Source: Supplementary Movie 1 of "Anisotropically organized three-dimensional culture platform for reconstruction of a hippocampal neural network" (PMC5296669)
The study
The authors load collagen solution into a channel in an elastic silicone (PDMS) chip that is held deformed, then let the chip return to its original shape while the collagen is still partly gelled. They test how the size and duration of this strain affect the collagen gel, which they want to use as a three-dimensional scaffold for neuron culture.

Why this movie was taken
It is part of the work on when to release the strain. Rat-tail type I collagen is labelled with the fluorescent dye TRITC (shown in grey), so bright signal is labelled collagen; no cells are described in this experiment. It is a single-panel confocal time-lapse. Labels read 'Before strain release' or 'After strain release', with a clock in minutes, from 0.5 to 9.5 min. The strain is released at 5 min. The chip was probably pre-stretched by 50% along one axis, as in the matching figure, but the caption does not say so. No scale bar is visible in the frames seen.

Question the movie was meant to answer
What does the collagen look like over time while the chip is held deformed, and does anything about it change when the strain is released?

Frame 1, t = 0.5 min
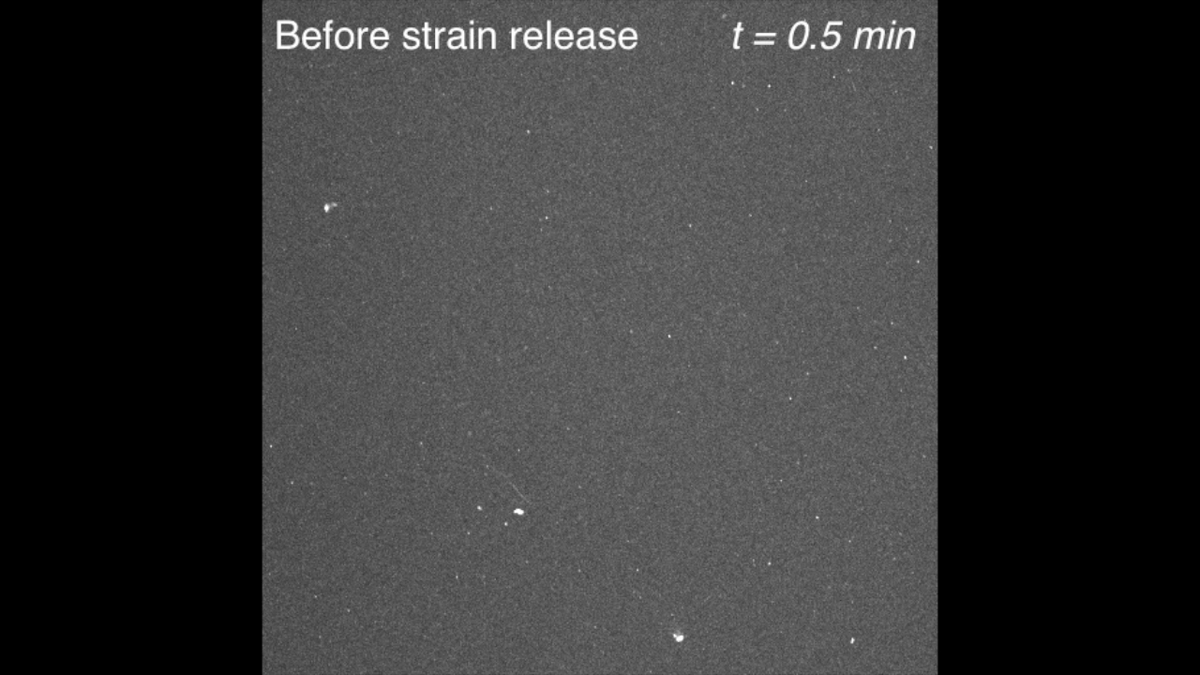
The system is a solution of type I collagen beginning to assemble into a gel inside a stretched silicone channel, with no cells to pull on it. Each collagen molecule is a stiff triple helix about 300 nm long and 1.5 nm wide. From other work, neutralised and warmed collagen passes through a lag phase while small nuclei form. The molecules then pack side by side in a staggered register, fibrils lengthen and thicken, and they entangle into a network that can carry load. The experiment probes what happens when the chip recoils during that transition: a liquid should mostly flow and forget the strain, whereas a partly connected network could be reoriented and then locked in place by further assembly.

At 0.5 min the collagen is still essentially a solution, probably in its lag phase. TRITC-collagen gives an almost even haze, as expected from molecules and small oligomers too fine to resolve. The scattered bright specks and few larger clumps are probably aggregates left from labelling or incomplete dissolution. A rare faint strand, such as the one beside a clump, could be an early or carried-over fibril. No network or shared fibre direction is visible, so holding the chip stretched has not visibly ordered the collagen.

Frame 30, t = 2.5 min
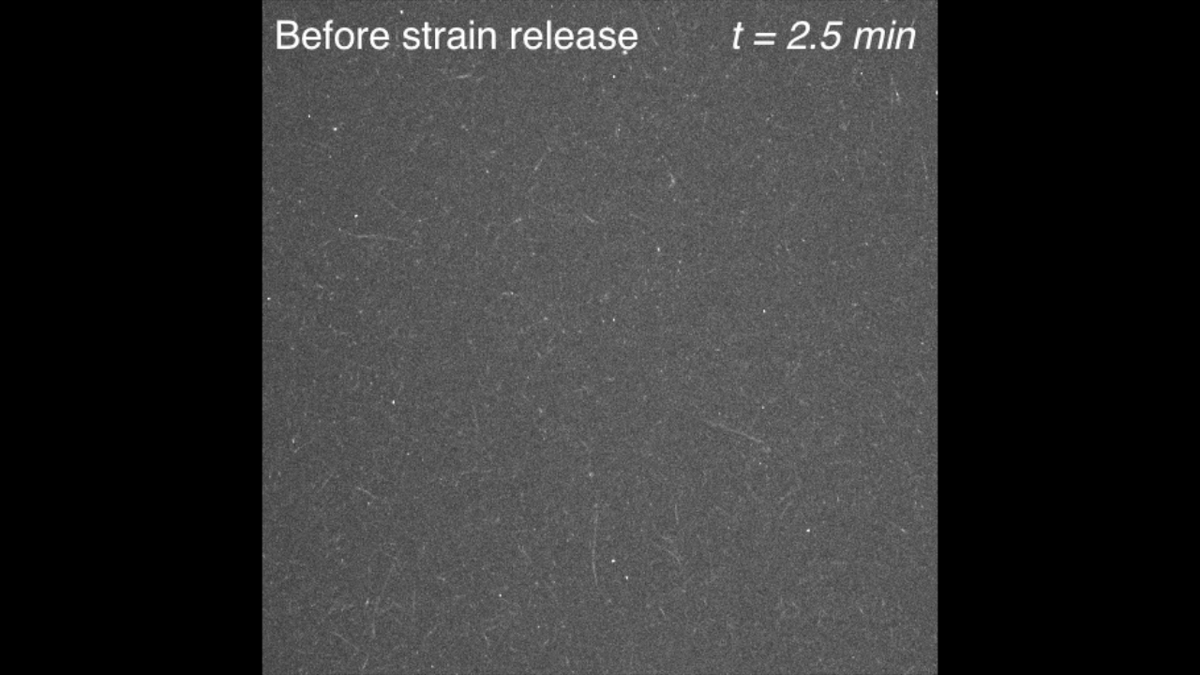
The collagen is leaving its lag phase: at 1.5 min it was still mostly haze with an isolated curved strand, but by 2.5 min many short, faint TRITC-labelled fibrils are scattered through the field. Nuclei that were too small to resolve have probably grown past a stable size, so molecules now add to them faster than they leave. The even haze persists, suggesting that much of the collagen is still monomer or fine oligomer, ready to feed later growth.

The fibrils lie along, across and oblique to one another, so the held stretch gives the growing collagen no obvious preferred direction. This makes sense if the liquid relaxed its stress soon after loading. The fibrils look mostly separate, and the clumps and specks do not keep their places between time points. That fits a sol that still flows, without a load-bearing network, although a shift in focal plane could also replace them.

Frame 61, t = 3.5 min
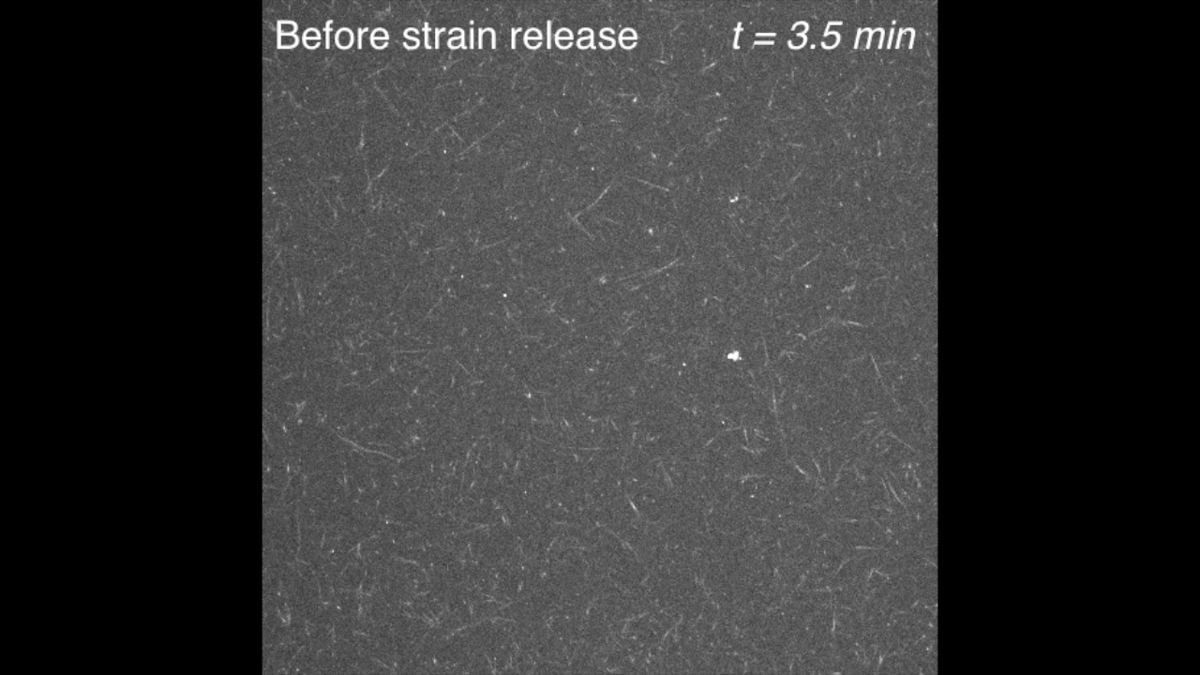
The collagen has entered rapid fibril growth. Within a minute, sparse faint threads have given way to many short TRITC-labelled fibrils throughout the field, many of them brighter than before. Their brightness suggests that each now packs more molecules side by side, as monomers and small oligomers join fibril tips and flanks. In earlier turbidity and X-ray work, linear dimers and trimers form during the lag phase and rapid lateral aggregation follows (PMC11800387), which would explain the steep rise after a slow start. Haze still fills the gaps, so unassembled or unresolved collagen probably remains.

Some fibrils now meet at angles or lie in near-parallel pairs, possibly early junctions and bundles, though an optical section cannot distinguish bonding from overlap. Most still look separate, and neither the earlier strands nor the clumps can be matched to their former places, so a network spanning the channel is not yet evident. Orientations remain mixed: growth under held stretch is still producing no clear alignment.

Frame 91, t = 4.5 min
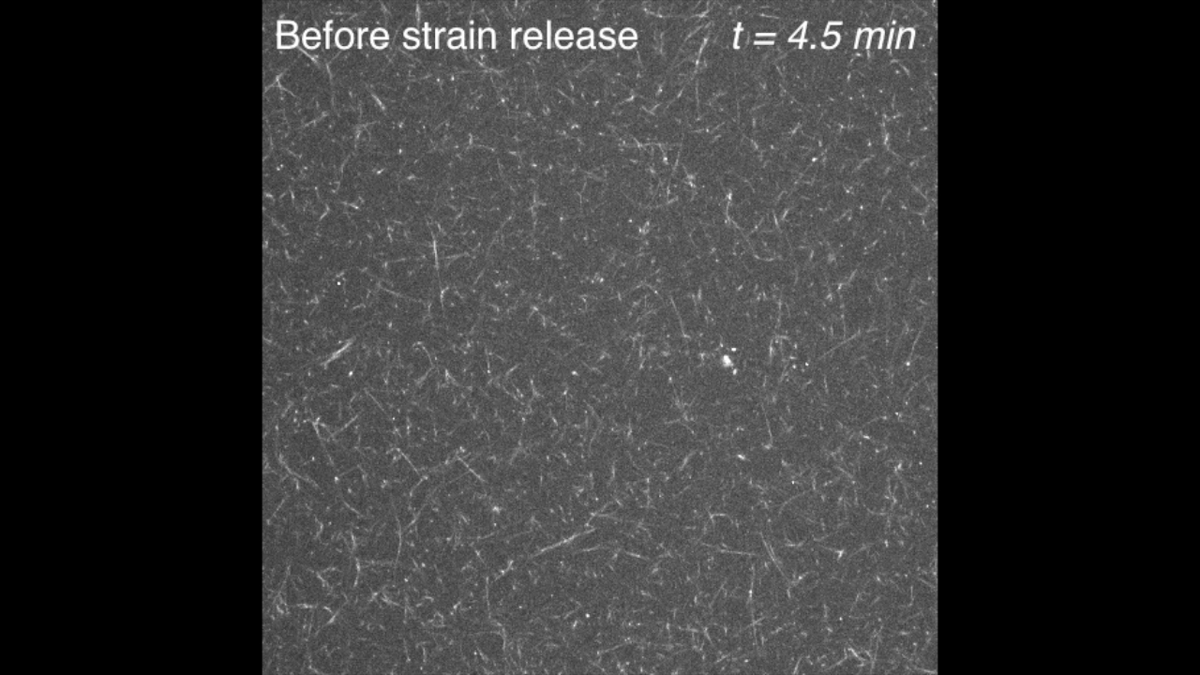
The collagen is still in rapid fibril growth and, half a minute before release, may already be a weakly connected network. TRITC-labelled fibrils are now denser, brighter and longer than at 3.5 min. The haze between them has dropped by about 3% while the mean signal has not changed, as expected if assembly moves label from the soluble pool into fibrils. Enough haze remains to suggest that collagen is still available to thicken fibrils and strengthen contacts.

For the first time some of the material holds its place: several clumps and part of the fibril pattern can be matched to 3.5 min, all displaced together by only about 1.5% of the field width. So the collagen has probably stopped flowing freely, either because fibrils have begun to link or because the liquid has become still. Many long fibrils have no counterpart, so growth or a change of depth also contributes, and short pieces still look isolated in this thin section.

Fibrils point in many directions, with only a slight preference for one axis (order about 0.17, where 0 is random and 1 is parallel). The study's unstretched chip shows a bias just as weak, so this need not come from the stretch.

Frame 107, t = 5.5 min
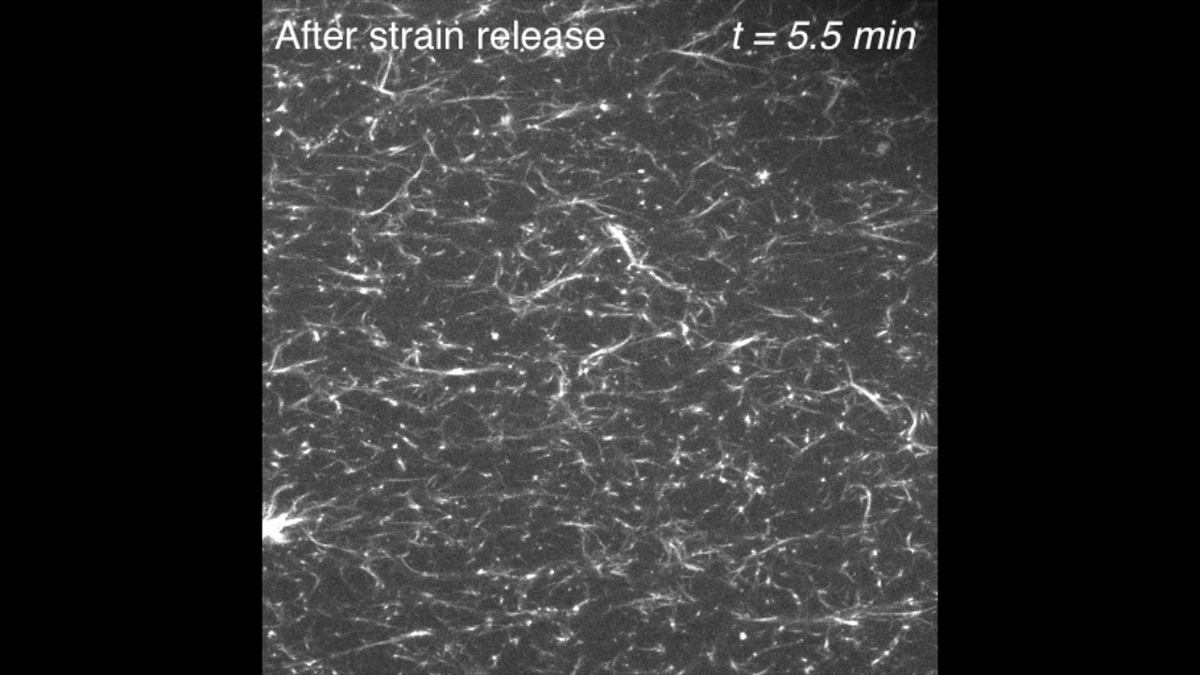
The collagen has changed from an almost randomly oriented fibril population to one with a clear directional bias within half a minute of strain release. Orientation order has risen from about 0.17 to 0.45 (0 is random, 1 is parallel), and the new axis lies at right angles to the slight preference seen before release. So the recoil, rather than the held stretch, probably ordered the fibrils. As the chip shortens along its stretched axis and widens across it, fibrils should rotate away from the shortening direction; the release axis is not marked, so this remains inference.

Alignment is incomplete: some strands lie oblique, and several are curved or kinked, as if compressed fibrils buckled. TRITC-labelled pieces are also brighter, thicker and about 1.5 times longer at the median, and the haze has dropped by about a tenth. Away from one corner that has darkened overall, probably because the moved chip shades it, the mean signal is almost unchanged. That fits label moving from solution into fibrils and bundles, helped perhaps by recoil pressing neighbours together, rather than a display change. No earlier landmark can be matched, so a changed focal plane may still exaggerate the thickening, but would not easily create the shared direction.

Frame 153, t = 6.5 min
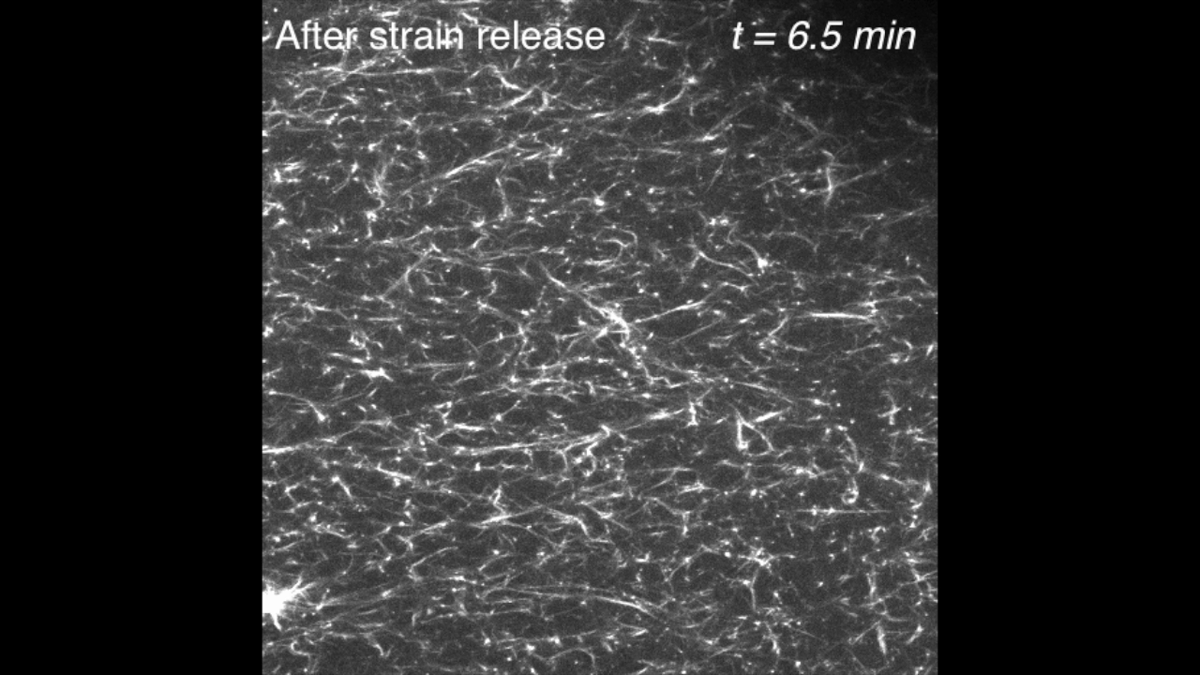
The collagen behaves like a connected gel that keeps the order imposed at release. The large clump, a star-shaped aggregate, a branched strand, the kinked central bundle and most of the fibril pattern have moved the same way, across the fibrils' common axis, by 11 to 14% of the field width in a minute. Before release some material was already holding its place, so a network may have begun to form earlier; here it is carried over a long distance without losing its arrangement.

The movement is not quite uniform. Distances across the fibril axis have shortened by about 5%, with almost no widening along it. This could be the last of the recoil still squeezing the gel, although movement during the scan, together with stage drift, could produce the same distortion.

Assembly continues within this framework: TRITC-labelled fibrils cover more of the field, the haze falls further, and order rises slightly to about 0.50, with oblique and curved strands remaining. Soluble collagen is probably adding to already aligned fibrils, thickening them and firming their contacts, which would help lock in the orientation. Fine details around the landmarks differ, so a small focal shift may account for some of the added fibrils.

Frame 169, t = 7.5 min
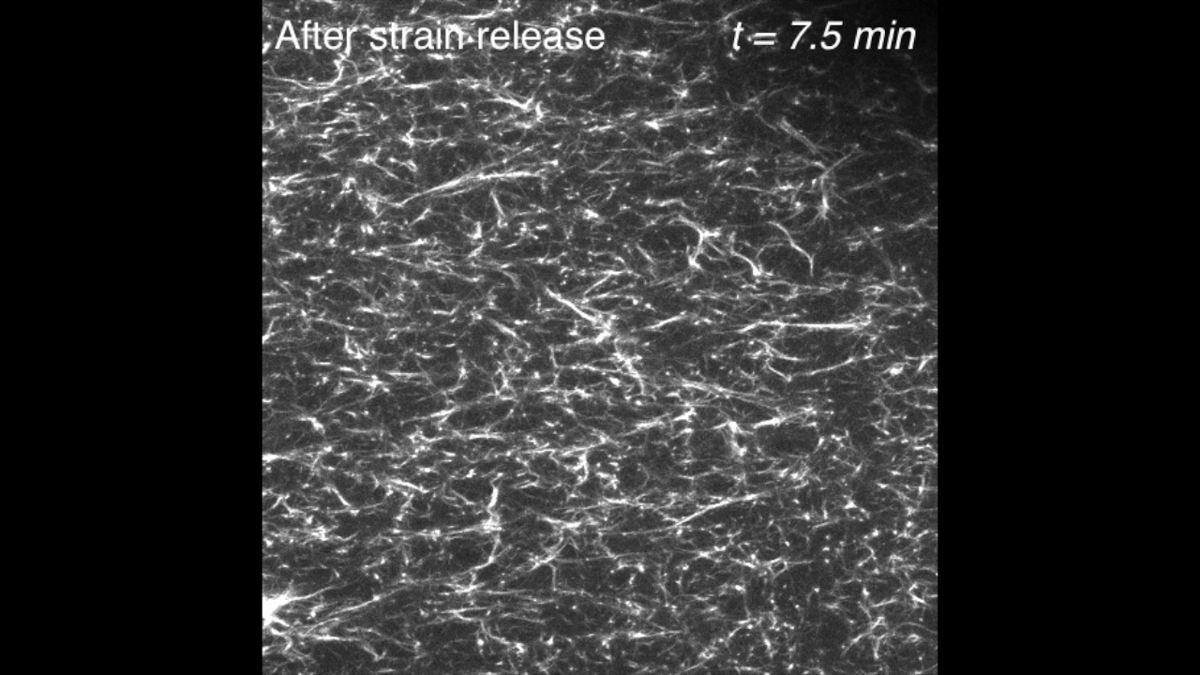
The collagen gel is keeping its alignment while assembly fills in the network. Two and a half minutes after release, most TRITC-labelled fibrils still follow the shared axis (order about 0.54), whereas fibrils free to rotate in liquid would be expected to lose some of that order. The whole fibril pattern can now be followed, and its movement has slowed sharply, from more than 11% of the field width in the previous minute to about 2% or less. The shift across the fibrils fades from one side of the field to the other, while all regions move about 1% along them. The gel therefore shortens by a further 2% or so across the fibril axis, with no matching widening, either as residual recoil or because it was still drifting while being scanned.

Many strands look brighter and thicker, finer fibrils now thread the gaps, and the haze falls again. Soluble collagen is probably still adding to the aligned framework, so new growth reinforces the order set by the recoil. However, a hooked strand has vanished, a triangular cluster has lost its sides and a curved strand has appeared, so a focal shift contributes. Order is also uneven: fibrils near one corner, away from the clump, remain more mixed in direction.

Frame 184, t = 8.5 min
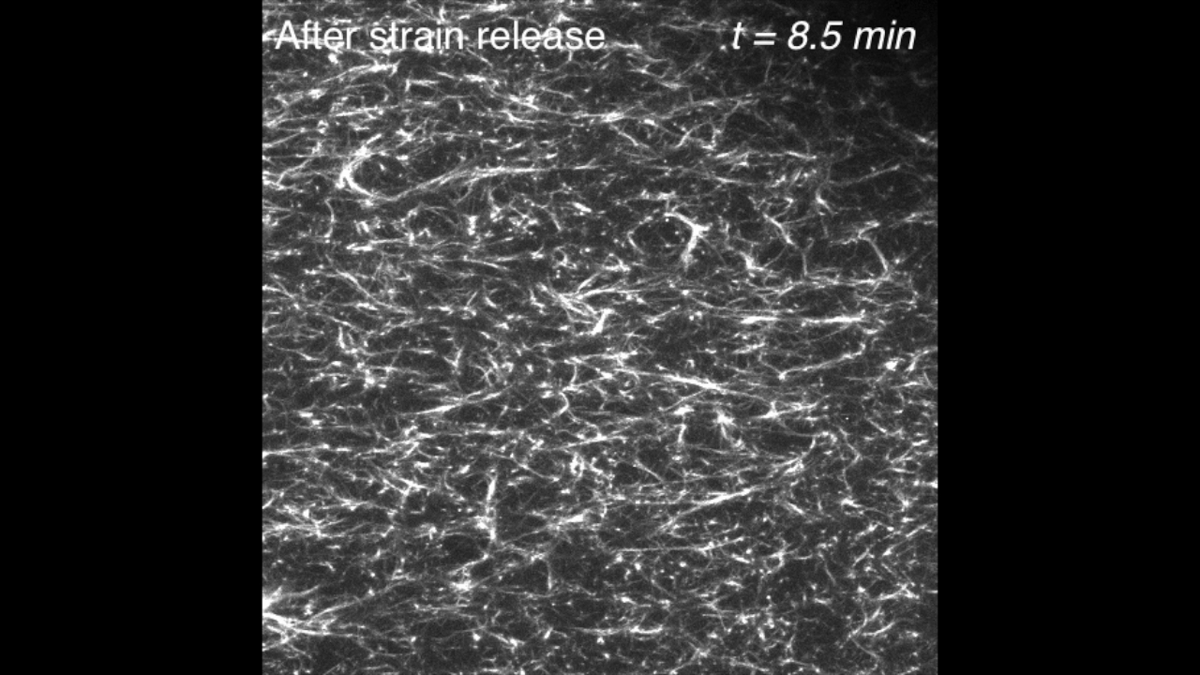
The collagen gel is holding its alignment three and a half minutes after release: most TRITC-labelled fibrils still follow the shared axis, although those in the corner away from the clump remain mixed. The straight fibril, the branched strand, the long oblique bundle and an upright strand keep their relative places and shift only slightly together, as expected if junctions now hold the network elastically.

Much of the apparent remodelling probably comes from a change of depth. The large clump has shrunk to a spray of strands and the central bundle has lost its lower arm, yet a dense aggregate is unlikely to dissolve while its surroundings assemble. Likewise, the hooked bundle that now meets the oblique one probably came into focus, since faint pieces of it were already there; whether the two are joined or only overlap cannot be told from one section. Its bend could record buckling during recoil. Any further thickening is modest, so assembly may be slowing as soluble collagen runs down, but a moving section cannot settle this.

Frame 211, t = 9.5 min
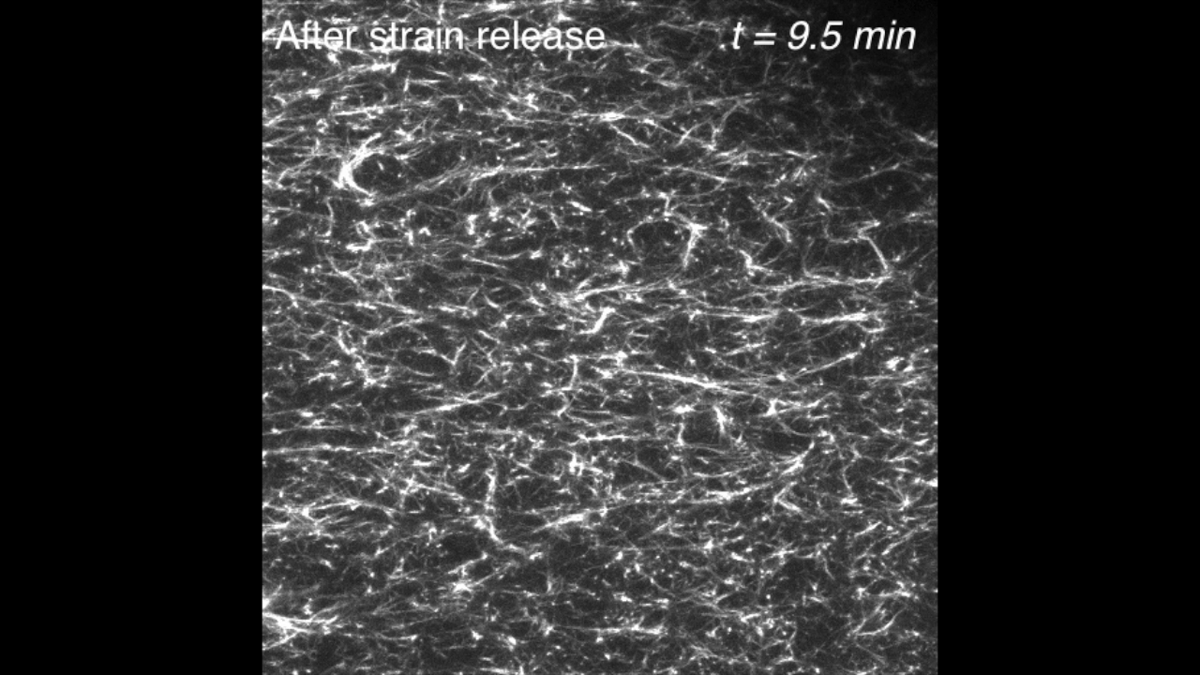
The collagen gel is stable in both position and alignment at the end of the movie, four and a half minutes after release. Most TRITC-labelled fibrils still follow the shared axis, the mixed corner stays mixed, and landmarks such as the upright strand, the straight fibril and the hook barely move. The earlier common drift has stopped to within about 0.2% of the field width everywhere, as expected of a settled network whose junctions resist rearrangement.

The changes that remain are local. The central bundle has thinned to strands lying along the axis, part of the oblique bundle has faded where it meets the hook, and other fibrils have appeared, while their neighbours hold still. A small depth shift probably explains most of this.

Overall brightness and the background haze change little, so assembly is probably slowing. Across the movie, the held stretch produced no more than a slight bias, at right angles to the final axis; strong alignment appeared only after release, in partly assembled collagen, and lasted.

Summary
Type I collagen assembles from solution into a fibrillar gel without cells, so its order must come from assembly, flow and deformation. At 0.5 min TRITC-collagen is an even haze with scattered specks, probably monomer and small oligomers in lag phase plus aggregates. Separate fibrils appear by 2.5 min and multiply by 3.5–4.5 min, pointing in many directions while the chip stays stretched. Between 3.5 and 4.5 min some clumps and fibrils already keep their places, so a weak network may be forming before release. The strain is released at 5 min. By 5.5 min many fibrils share one axis and look thicker, brighter and sometimes kinked. Recoil probably rotated and bundled fibrils, turning them away from the direction of shortening. By 6.5 min the whole pattern has moved across its own fibrils by 11–14% of the field width, keeping its arrangement as a connected gel would; the drift fades and has stopped by 9.5 min. Distances across the fibrils shorten by about 5% and then 2% as it slows, either residual recoil or scanning of a moving sample. The alignment lasts, probably because junctions formed and remaining soluble collagen thickened the oriented framework. Timing would matter: a liquid would forget the strain, whereas a firm gel might spring back or buckle rather than reorient.

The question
While the chip is held deformed, the collagen goes from haze (0.5 min) to many short fibrils (3.5 and 4.5 min) with little shared direction. Orientation order (0 random, 1 parallel) is at most 0.17 at 4.5 min, along an axis at right angles to the later one and no stronger than in the study's unstretched chip. After release it is 0.45 at 5.5 min and 0.55 at 9.5 min, though oblique strands and a mixed corner remain. The movie answers clearly that a visible change coincides with release. It answers the cause only partly: it includes no unreleased time course, the axis is unmarked, and no landmark links the fields before and after. The study's other movies support the recoil, since finished gels are clearly ordered in a pre-stretched chip (about 0.45–0.51) and weakly ordered in an unstretched one (about 0.16–0.27). A changed plane could explain some brightening, but hardly the shared orientation. Display scaling is unlikely, because outside a shaded corner the mean signal rises by only about a tenth over the movie while the haze falls.

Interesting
First, fibrils become abruptly thicker, brighter and longer across release, and better ordered than simple rotation predicts. If the strain was 50%, rotating the 4.5 min fibrils with the recoil would give an order of only about 0.26–0.39, against 0.55 measured fibril by fibril. Recoil may also bundle neighbours, buckle those lying along the shortening axis or speed assembly. I am moderately sure of the change but unsure of the cause. Whole-depth imaging with turbidity measurements, alongside an unreleased chip, would separate these from ordinary growth and focus.

Second, curved and kinked bundles persist among aligned fibrils, including the hook at 9.5 min. They may be fibrils that buckled because junctions stopped them rotating; collagen fibres in other work are stiff in tension but bend or buckle in compression (PMC2691583). This is tentative, since none was followed through release. Rapid imaging in three dimensions with bead tracking could test it, with earlier and later releases varying connectivity.

Third, fibrils radiate from some clumps, notably the large one at 5.5–7.5 min. Aggregates may nucleate fibrils or gather existing ones, and could act as anchors that disturb local alignment. The arrangement is clear but its origin is a guess. Filtering out aggregates, or adding separately labelled seeds, and then mapping nearby orientation would test this.

